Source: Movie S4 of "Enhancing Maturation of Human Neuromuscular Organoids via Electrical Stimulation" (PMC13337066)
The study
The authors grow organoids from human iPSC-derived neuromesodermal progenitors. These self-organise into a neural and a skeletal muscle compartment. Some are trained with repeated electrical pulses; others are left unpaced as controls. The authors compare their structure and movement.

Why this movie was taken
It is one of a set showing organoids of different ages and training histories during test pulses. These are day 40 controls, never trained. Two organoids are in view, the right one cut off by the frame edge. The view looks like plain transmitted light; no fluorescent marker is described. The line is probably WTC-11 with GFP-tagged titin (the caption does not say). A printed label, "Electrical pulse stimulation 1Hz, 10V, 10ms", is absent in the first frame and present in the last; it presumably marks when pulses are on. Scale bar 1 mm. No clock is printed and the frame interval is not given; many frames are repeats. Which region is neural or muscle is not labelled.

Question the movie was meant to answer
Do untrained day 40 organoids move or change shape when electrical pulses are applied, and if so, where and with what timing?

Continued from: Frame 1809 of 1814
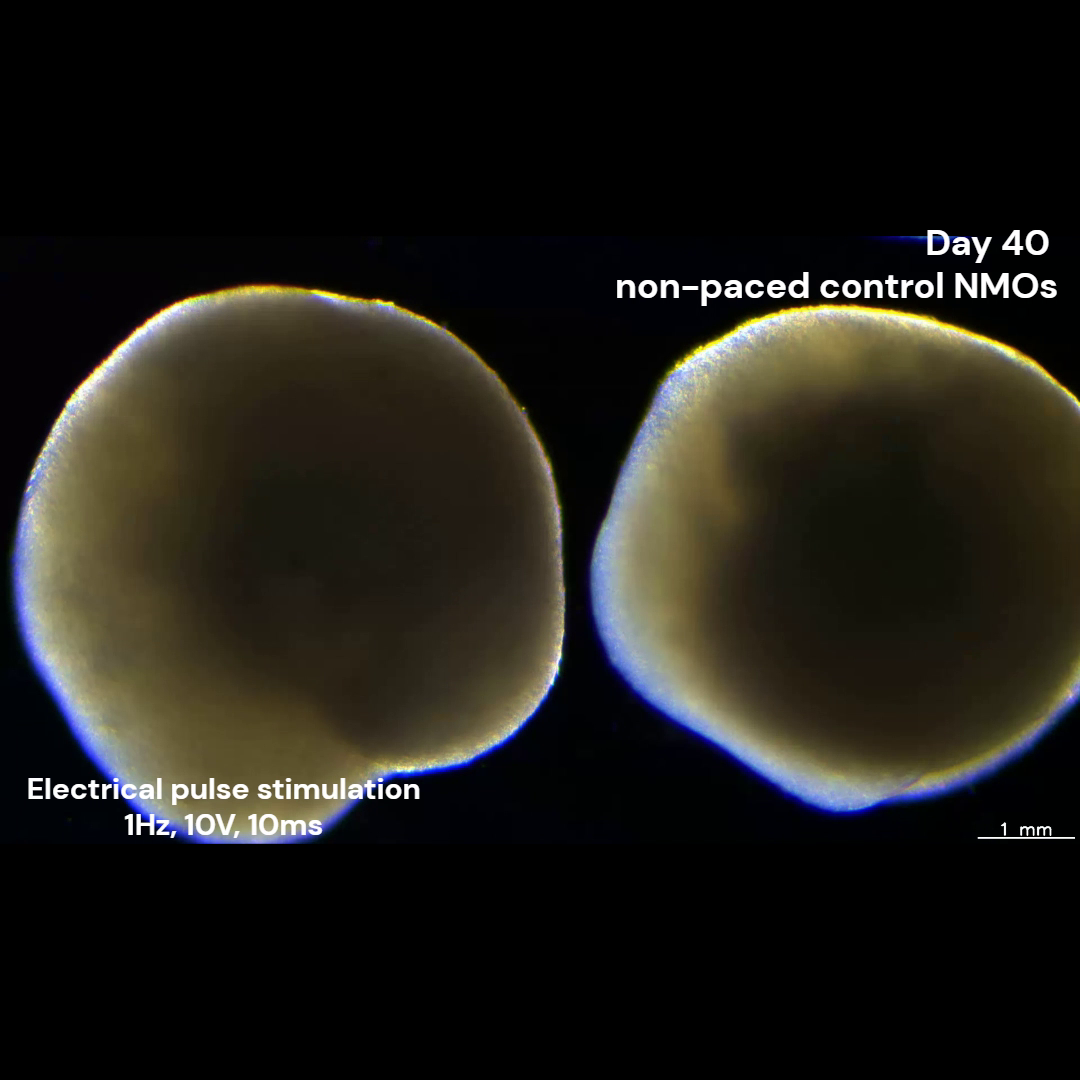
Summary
Neuromuscular organoids pair motor neurons with skeletal muscle. A pulse can fire motor axons, which release acetylcholine, or depolarise fibres directly; calcium release then shortens sarcomeres. Before the label, which appears near frame 325, neither untrained organoid moves rhythmically. From about frame 340 both move. The fully visible organoid peaks near frame 353, its notch-side edge rising by about 65 µm and its outer flank moving out by about 50 µm, then partly recoils. It goes on pulling once about every 30 frames to the end of the record. The beat at the notch-side edge shrinks from about 25 µm to 4 µm over the first eight to ten cycles, then declines slowly to about 2 µm. The cut-off organoid beats in step but moves in a different direction, with rim swings of about 3 µm falling to 1 µm. The displaced baseline recovers slowly and incompletely. One slower local change, near frames 940 to 980, occurs in the dense part of the fully visible organoid only.

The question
Yes: both untrained day 40 organoids move under stimulation, and at least the fully visible one changes shape. Movement is largest beside the notch. At the first pulls the dense region shortens by about 1% between upper rim and notch side while the organoid widens slightly lower down; the rest is sliding or tilting. The rhythm is regular, about 29.9 frames per beat, and absent before the label. That matches 1 Hz if the movie runs in real time at 30 frames per second. The authors' day 30, trained day 40 and untrained day 50 movies show the same 30-frame rhythm. Response delay cannot be measured from a printed label. Muscle contraction is likely, not proven, and neural and muscle regions remain unassigned.

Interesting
First, the beat is strong at onset and falls to a small, sustained level. Transmitter depletion, receptor desensitisation, fibre fatigue or electrode polarisation could each do this, as could an organoid settling into a firmer seat. I am sure of the fading, unsure of the cause. Rest followed by a second train, with current recorded, would test it.

Second, the beat need not be synaptic. In other human organoids, curare blocks spontaneous muscle contractions, so those depend on junctions [PMC8346474]. Yet in the authors' day 60 movie of an untrained organoid, pulse-timed movement continues under the curare label, reduced but not abolished. At 10 nM the block may be incomplete, and the age differs. Direct fibre excitation is my leading guess, with moderate confidence. A higher curare dose, or tetrodotoxin with long and short pulses, would separate the routes.

Third, the two organoids share their timing but not their direction. A common electrical driver explains this, but so could one tissue pushing the other through the medium: in the day 30 movie, debris in the medium rocks at the same rhythm. The shape change favours contraction inside at least one tissue. Blocking myosin, stimulating each organoid alone, and imaging calcium would settle which of them pulls.

